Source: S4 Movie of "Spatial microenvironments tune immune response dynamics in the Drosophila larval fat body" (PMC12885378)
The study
The authors inject bacteria into early third-instar Drosophila larvae, image fluorescent reporters of antimicrobial peptide genes in the living animals, and ask what shapes where in the fat body these genes are expressed. One factor tested is flow of the hemolymph (insect blood), which the heart, a single tube, helps to pump.

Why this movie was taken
To check a genetic perturbation of the heart. Left panel: wild-type larva. Right panel: larva in which myosin heavy chain (Mhc) is knocked down by RNAi using the heart driver NP1029-Gal4 (NP1029>Mhc-RNAi). Both are shown in greyscale; the signal is green autofluorescence of the tissue, not a specific marker. Anterior is to the left. Real-time movie; the printed clock runs from 0.00 to 8.91 s over 100 frames (about 0.09 s apart). Scale bar 250 µm, drawn in the left panel. The microscope, and whether these larvae were anaesthetised, are not stated for this movie.

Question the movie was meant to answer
What movements of the heart and of the body are seen in each larva?

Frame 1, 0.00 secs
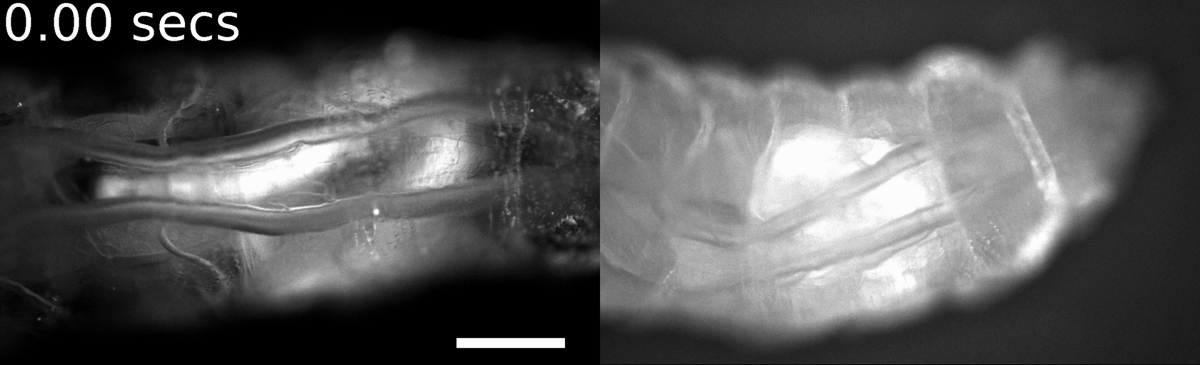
The system is the larval dorsal vessel, the single muscular tube that moves hemolymph through an open circulation. In Drosophila larvae generally, a wider posterior heart takes in hemolymph through valved openings (ostia) and pumps it forward through a narrower aorta (PMC11925464). The tube lies at the dorsal midline between the two main tracheal trunks, and myosin in its cardiomyocytes pulls on actin to narrow it, about 2.5 to 3.3 times per second in third-instar larvae (PMC3003684). Knocking down Mhc with NP1029-Gal4 should deprive those cells of their motor, while body-wall muscle should keep working if the driver is confined to the heart. Body movement also stirs hemolymph, so it has to be judged separately from heartbeat.

Both larvae show the paired trunks, which mark where the heart should lie. In the wild type they run lengthwise with fine side branches; in the knockdown larva they run obliquely, and the tapered body end lies posteriorly. The bright tissue between and beside them is probably gut or its contents, deeper than the heart. No heart wall can be identified with confidence here, although another movie of this study shows that autofluorescence can outline a heart that is in focus. One frame cannot show whether either heart is beating; rhythmic tugging of midline tissue or trunks would be the evidence.

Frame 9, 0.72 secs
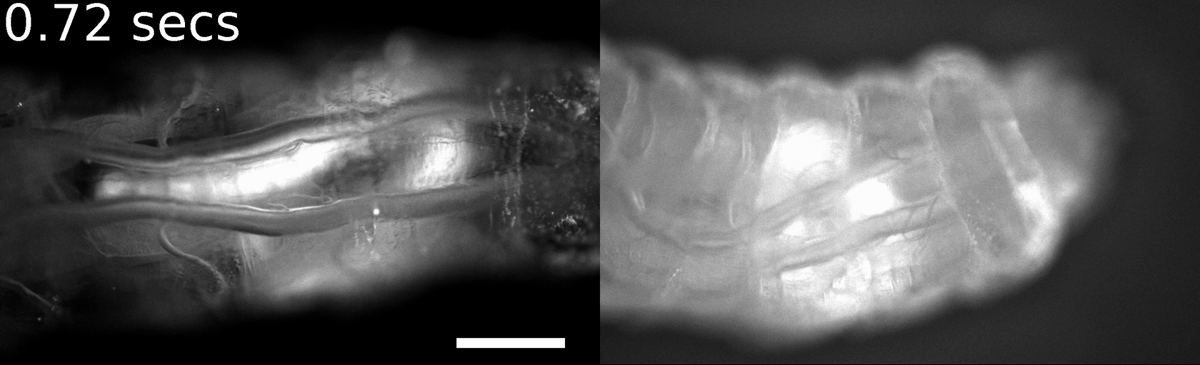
The knockdown larva contracts its body wall, so muscle outside the heart still works, as expected if the Mhc loss is confined to the heart. Its tail end is drawn steadily forward by about 80 µm over 0.7 s and cuticle folds gather in the segments ahead, a shortening probably driven by longitudinal body-wall muscles. The bright gut region slides relative to the tracheal trunks: its posterior edge withdraws forward between them, and tracheal side branches come into view. In crawling larvae, the tail and head typically move together as a stride begins (PMC9199175), so this may be the start of a stride, though one forward pull cannot establish that. Such shortening would push hemolymph around without any heartbeat, and it could hide small heart movements here.

The wild-type body wall stays still, but its two tracheal trunks are drawn toward each other and released, with inward positions at 0.27 and 0.63 secs. The bright midline tissue between them changes outline in step. A pull on both sides of the midline fits a heart beating between the trunks.

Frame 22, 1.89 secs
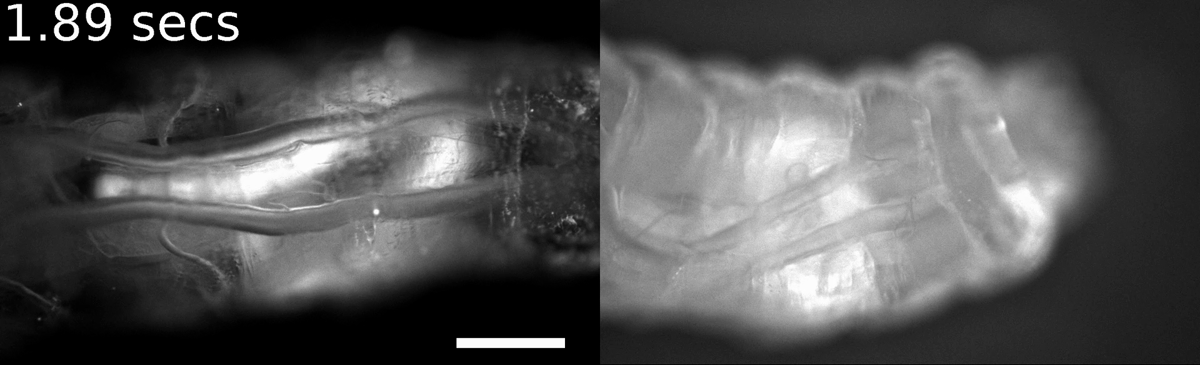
The knockdown larva keeps shortening, but more slowly. Its tail creeps forward until about 1.5 secs with no rebound, so the body-wall muscles are probably holding a sustained contraction. No contraction wave has clearly travelled forward through the segments, so a full crawling stride remains unproven. The internal organs rearrange as the body shortens: the bright gut patch between the trunks shrinks and dims, probably as it slides forward or sinks out of focus, while gut contents beside the trunks regroup. A tracheal side branch off one trunk, nearly straight before, now bends into a loop, as expected if shortening removes its tension.

All of this drifts one way. No repeated narrowing and widening of the midline stands out, which fits a heart lacking myosin, although the body movement could mask weak beats.

The wild-type heart probably changes its rhythm. The trunks make only a small inward movement near 0.99 secs, then spread and resume full inward strokes at 1.35, 1.62 and 1.89 secs, 0.27 s apart, with swings of up to about 9 µm. The body wall does not move with them. One weak beat followed by strong, regular ones is compatible with the natural irregularity of larval hearts (PMC3003684).

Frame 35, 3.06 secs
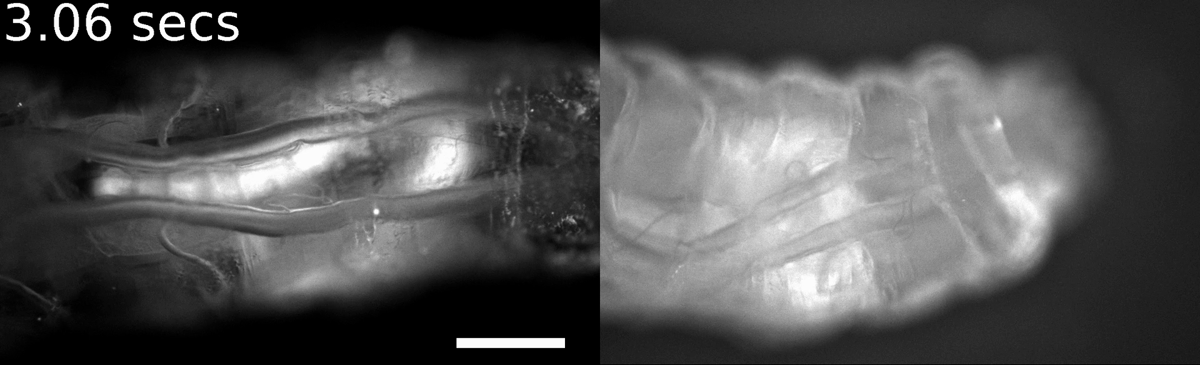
The wild-type heart is very probably beating, and the rhythm is now clear. Both tracheal trunks, the fine branches beside one of them and the edges of the midline tissue are drawn inward at 2.16, 2.43, 2.70 and 2.97 secs, one stroke every 0.27 s or about 3.6 per second, near the range reported for larval hearts (PMC3003684). The nearer part of one trunk swings by 7 to 9 µm and the opposite trunk by 4 to 5 µm in the opposite direction, so both converge on the midline. The inward movement is quicker than the return, which fits a contraction followed by slower refilling. The cuticle spot moves by about 1 µm at most, so the body wall is not the source, and gut muscle is unlikely to pull both trunks at this steady rate. The heart wall itself remains unresolved.

The knockdown larva has almost stopped shortening: its tail holds position and the folds persist, so body-wall muscle is probably maintaining tension. Gut material still redistributes slowly between the trunks. With the body quieter, masking is less of a concern, yet no comparable back-and-forth tugging appears, which strengthens the case that Mhc loss has weakened or stopped the heart.

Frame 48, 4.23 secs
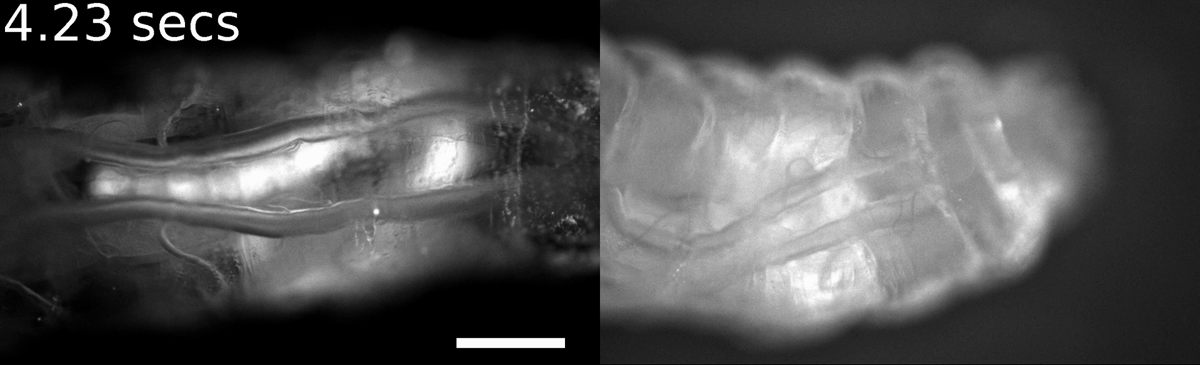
The wild-type heart probably keeps cycling between contraction and relaxation. The trunks and fine tracheal branches are drawn inward at 3.24, 3.51, 3.87 and 4.14 secs, mostly 0.27 s apart, with the body wall still. A second, slower movement is separate from this: a grey dent opens between the bright gut and one trunk from about 3.1 secs, is deepest near 3.4 and has nearly filled by 4.0, spanning several beats. A local dent of this duration is probably a contraction of the gut wall, or gut contents shifting, rather than the heart filling. At 4.23 a similar narrowing begins farther forward along the gut.

The knockdown larva holds its shortened posture, with the body-wall muscles probably still under tension. One small twitch interrupts this at 3.96 secs: the tail and the fold ahead of it jump backward by roughly 10 to 20 µm within 0.09 s, then mostly settle back. Inside, gut material keeps drifting: a bright patch grows between the trunks, and the anterior part of one trunk bows more. These shifts are slow or single, whereas the wild-type tissue reverses within 0.3 s again and again, so they give no sign of a beating heart.

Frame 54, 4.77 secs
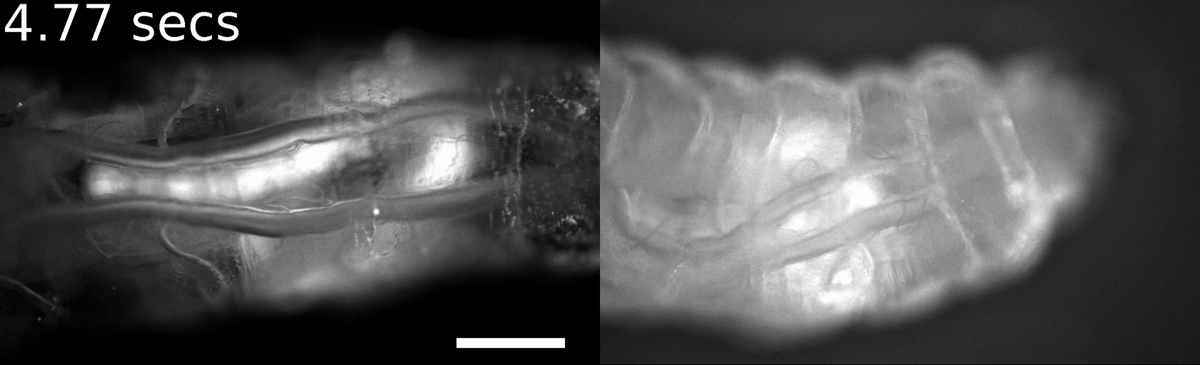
The knockdown larva holds its contracted posture almost motionless until about 4.6 secs, and that quiet stretch is informative: with body movement nearly absent for about 0.4 s, midline tissue shows no repeated tugging. This again fits a heart weakened or stopped by Mhc loss, although the heart wall itself is not visible.

The body wall then starts to release. The tail edges backward by a few micrometres by 4.68 secs and by about 30 µm more by 4.77, and the segment borders farther forward begin to move toward the head. Gut material brightens between and beside the trunks as the cuticle folds near the tail shift. Movement toward both ends at once fits longitudinal body-wall muscles losing tension along the body, and not a heartbeat, which would be local and repeated.

In the wild type, the trunks and fine tracheal branches are drawn inward at 4.41 and 4.68 secs and are already on their way back by 4.77, while the cuticle spot hardly moves, so the beat continues. The narrowing of the anterior gut lasts from about 4.2 to 4.7 secs, longer than a single beat, and is probably the gut's own movement.

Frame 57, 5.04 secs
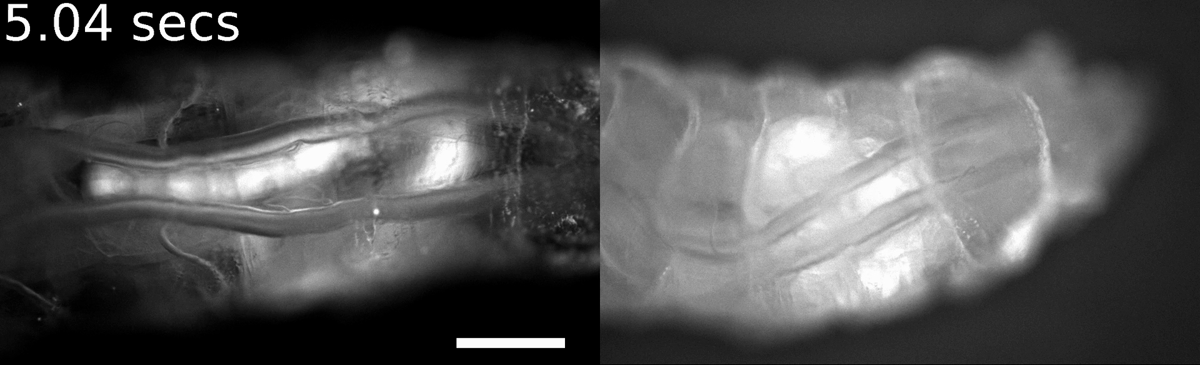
The knockdown larva now re-lengthens rapidly toward both ends. Its tail moves backward by about 85 µm over the 0.27 s, and the folded segment just ahead of it opens out; at the same time the segment borders in the anterior part of the view move toward the head by about 30 µm. Longitudinal body-wall muscles are probably relaxing over much of the body together, with internal hemolymph pressure or antagonistic muscles pushing it out. The posterior tracheal trunks slide backward and straighten, and the gut material between them shifts back and spreads lengthwise, so the organs seem to be carried with the body wall. Retraction held for nearly three seconds and then reversed weakens the idea of a forward stride, which takes about one second in freely crawling larvae (PMC9199175). Such large movement would hide any weak heartbeat.

In the wild type, the trunk and its fine branches lie outward at 4.86 and are drawn inward again at 4.95 secs, with the body wall still, consistent with continued beating.

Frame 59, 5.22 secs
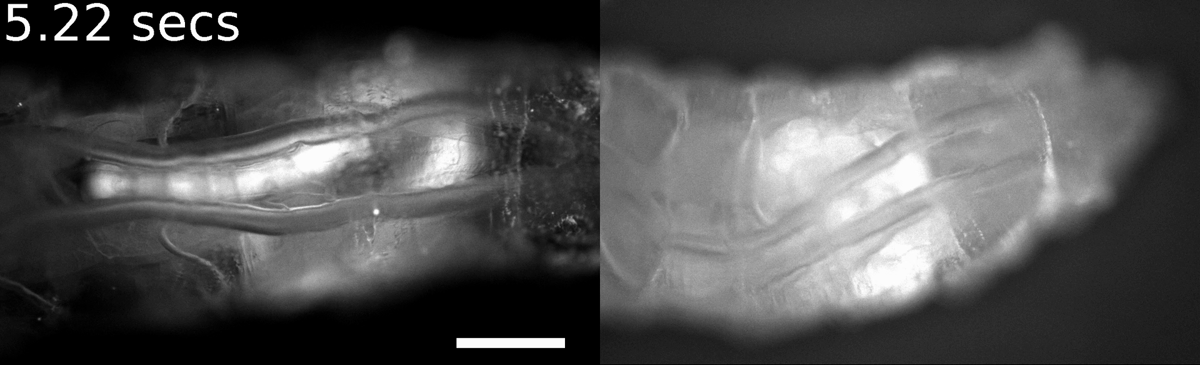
The knockdown larva keeps re-lengthening at both ends by similar amounts. The tail moves backward by about 30 µm, mostly in the first 0.09 s, while the more anterior segment borders move toward the head by nearly the same distance. The bright cuticle folds thin and fade, including the one beside the tail, as expected if longitudinal body-wall muscles are losing tension and the wrinkled cuticle is being pulled flat. Internal hemolymph pressure probably helps. Gut material brightens and fills the space between the trunks as far as the next segment border, and spreads beside them, while the more anterior gut mass dims and becomes lumpy. These organs are probably being redistributed, or moved into focus, by the changing body shape. Any weak heartbeat would still be masked.

In the wild type, the trunk and its fine tracheal branches lie outward at 5.13 secs and are drawn inward again at 5.22, one more beat on the 0.27 s rhythm, while the body wall stays still. A dent in the bright gut between the trunks persists through this beat, so the gut is probably moving on its own, slower schedule.

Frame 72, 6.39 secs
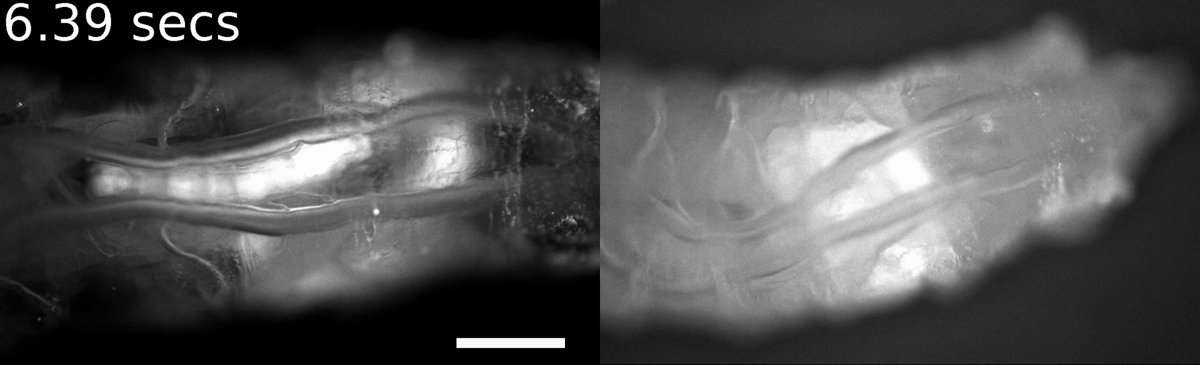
The knockdown larva completes most of its re-lengthening and settles, as expected when longitudinal body-wall muscles lose tension and internal pressure stretches the cuticle flat. The fold near the tail is still a continuous ridge at 5.40 secs, thins by 5.58, and by 6.03 has opened into scattered points, probably small cuticular hairs or denticles that had been crowded together. The tail edges backward while segment borders and tracheal branches farther forward shift anteriorly, so the body again lengthens both ways. The gut mass beside the trunks becomes smaller and sharper-edged, probably as it is repositioned beneath the stretched wall.

From 6.03 to 6.39 secs the body is almost still, giving another chance to see a heartbeat, and no repeated midline tugging stands out. Slight beats could still be missed.

In the wild type, the trunks are drawn inward at 5.49, 5.76, 6.03 and 6.39 secs, so the beat continues, with the last interval slightly longer. The bright gut between the trunks broadens slowly over the same second without reversing at each beat, so gut contents are probably shifting independently.

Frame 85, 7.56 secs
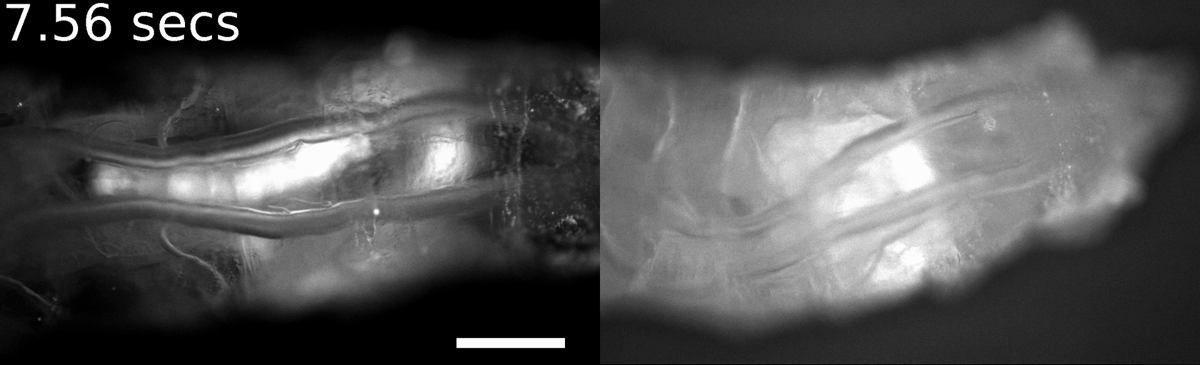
The knockdown larva stays lengthened, but it is not fully at rest: its anterior segments begin to contract. Their borders creep toward the head until about 6.6 secs, turn round, and then move toward the tail, slowly at first and faster from about 7.2 secs, by some 40 µm in all. The borders behind move less, so by 7.56 the two anterior segments that can be measured have shortened by about 5 to 10%. The longitudinal muscles there are probably starting to shorten. The tail drifts backward by only about 15 µm, perhaps because the anterior contraction pushes hemolymph and organs that way.

These movements are slow and one-directional. No back-and-forth tugging of the midline stands out, again fitting a heart weakened or stopped by Mhc loss. Normal larval hearts also slow or pause around crawling contractions (PMC3003684), so a body that keeps moving is not a perfect test.

In the wild type, the trunks and fine tracheal branches are drawn inward at 6.66, 7.02 and 7.29 secs and lie outward at 7.56, while the cuticle spot hardly moves. The heart is probably still beating, with intervals now alternating between about 0.27 and 0.36 s.

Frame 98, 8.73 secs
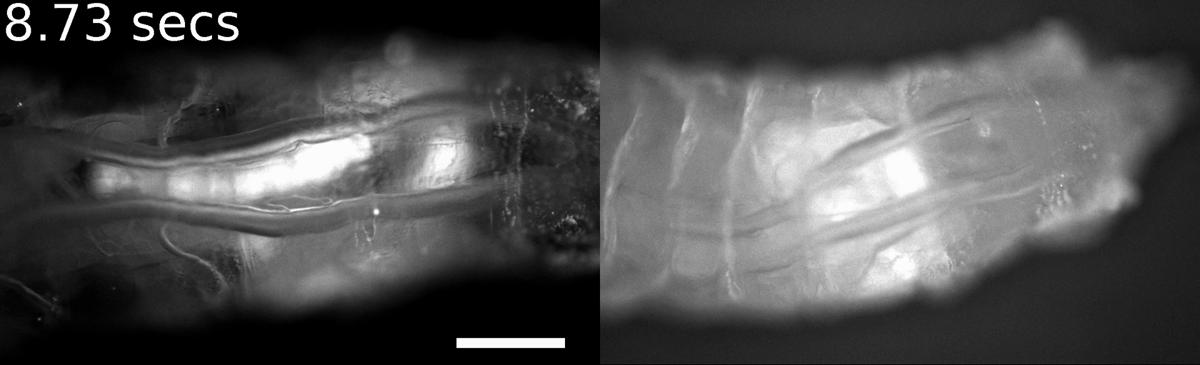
The knockdown larva strengthens the contraction of its anterior segments while its posterior half stays extended. Cuticle ridges at the segment borders move toward the tail and sharpen, another ridge comes in from the anterior side, and the borders draw closer together: the two measurable anterior segments end up about 15 to 20% shorter than before the contraction began, while the next one hardly changes. Most of this is done by 8.10 to 8.20 secs and then held, with one ridge crossing the trunks by 8.37. Longitudinal muscles in those segments are probably shortening and buckling the cuticle, so the body wall still works regionally. The tail and posterior borders slide forward by about 15 µm over the same time. Whether this starts a backward wave is unclear, as it has not clearly spread to the tail.

From 8.37 to 8.73 secs the body is nearly still, and again no repeated midline tugging stands out, consistent with a weakened or silent heart.

In the wild type, the trunks and fine tracheal branches are drawn inward at 7.65, 8.01, 8.28 and 8.64 secs and are starting back by 8.73, consistent with continued beating, a little slower than the 0.27 s rhythm seen earlier.

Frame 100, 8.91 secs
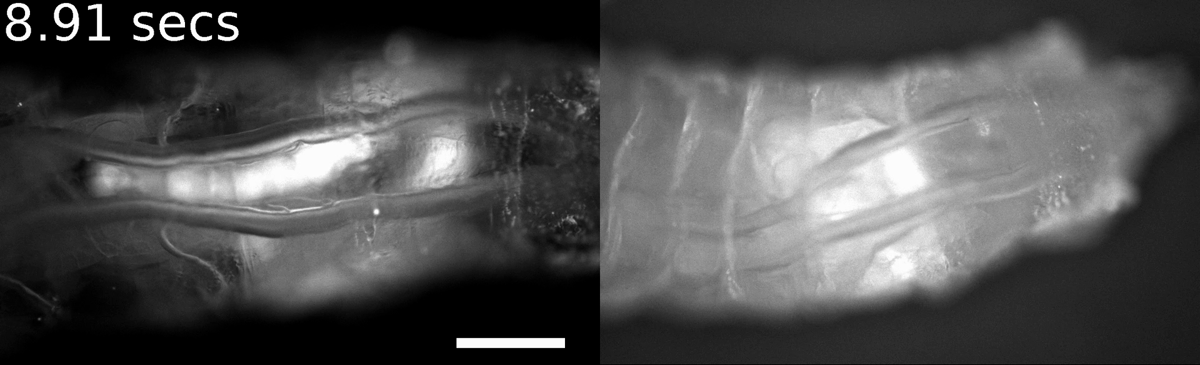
The wild-type heart probably passes into the relaxing part of its cycle. The trunk and its fine tracheal branches, drawn inward at 8.64 secs, move outward through 8.82 and 8.91, while the cuticle spot holds still. The bright gut contents keep their new, broader shape through this half-beat.

The knockdown larva holds its contracted anterior segments, with ridges, trunks and tail in place and no midline tugging. The anterior contraction has not spread to the tail, so a backward wave remains unproven.

Over the whole recording, the wild-type trunks converge and separate about 3.4 times per second in a nearly still body, whereas the knockdown larva shows body-wall contractions without comparable tugging. A trunk swing as large as the wild type's would have shown in its quieter stretches. That fits heart function lost or strongly reduced by Mhc knockdown with body-wall muscle spared. However, the heart wall was never resolved, this is one larva of each genotype, and normal hearts can pause for over two seconds in a minority of larvae (PMC3003684). Body movements could still stir hemolymph.

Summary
The larval heart is a myosin-powered tube at the dorsal midline between the two tracheal trunks. Body-wall muscles can also move hemolymph by squeezing the body cavity.

The wild-type body wall stays almost still throughout, but its two trunks are drawn toward the midline and released about 3.4 times per second. The rhythm is steadiest from 1.35 to about 6 secs, one stroke every 0.27 s, with a weak beat near 0.99 and longer intervals of about 0.36 s after 6 secs. One trunk swings by 7 to 9 µm and the other by 4 to 5 µm in the opposite direction, with fine tracheal branches moving in step. Cardiomyocyte shortening is the likely cause. The bright tissue between the trunks, probably gut, also narrows locally for half a second or more (near 3.4, 4.4 and 5.2 secs), independently of this rhythm.

The knockdown larva moves its body wall strongly. Its tail is drawn forward by about 140 µm, mostly by 1.5 secs, and the posture is held until about 4.6, apart from a small twitch at 3.96. It then re-lengthens toward both ends, mostly by 5.6, as the folds flatten. From about 6.7 secs the anterior segments contract, by 15 to 20% at about 8.2, while the posterior half stays extended. Its gut and trunks shift with these movements, but its midline shows no repeated tugging, even in quiet stretches.

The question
The movie answers this largely, though heart movement is inferred from the organs beside it. Body movement is clear: the knockdown larva shortens (0.00 to about 1.5 secs), re-lengthens (about 4.6 to 6.6) and contracts anteriorly (from about 6.7), whereas the wild-type body wall barely moves. In the wild type, both trunks converge on the midline at a steady 3 to 4 strokes per second, close to the rates reported for larval hearts (PMC3003684), which strongly suggests a beating heart. No such motion appears in the knockdown larva during quiet stretches (about 2.2 to 3.8, 4.1 to 4.6, 5.9 to 6.6 and 8.3 to 8.9 secs); a trunk swing of about 5 µm would have been noticed, at least in the longest of them, if both panels share the drawn scale, but a weaker beat could be missed. This fits a heart stopped or strongly weakened with body-wall muscle spared. The heart wall was never resolved, the knockdown view is hazier, normal larval hearts can slow or pause around body movements (PMC3003684), and there is one larva per genotype.

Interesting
1. Body-wall contraction displaces the knockdown larva's gut and trunks substantially. It may therefore stir hemolymph without a heartbeat. Here only the organ movement is seen, but the legend of another movie of this study, of the same genotype, describes injected bacteria pushed around by body-wall contractions and not pumped through the heart. Tracking particles with and without body-wall paralysis would measure how much mixing this provides.

2. The knockdown larva contracts its posterior and later its anterior segments, with no complete wave seen between them. The posterior contraction lasts over 4 s, whereas a whole stride takes about 1 s in free crawling (PMC9199175). This could be thwarted crawling in a restrained animal, or altered behaviour. I have low confidence in either, and the wild type's stillness may reflect handling rather than genotype. Longer recordings of several larvae per genotype, including driver-only and RNAi-only controls, held identically, would help, as would muscle calcium imaging.

3. The wild-type tracheal trunks and their fine branches move with each presumed beat although the cuticle stays fixed, suggesting that they are mechanically coupled to the heart. They could therefore report heart rate without a label. I am confident that the motion is rhythmic, and fairly confident of its source, because it pulls on both sides of the midline and is faster and steadier than the gut's own movements. Imaging a heart-wall marker alongside the trunks would settle it.

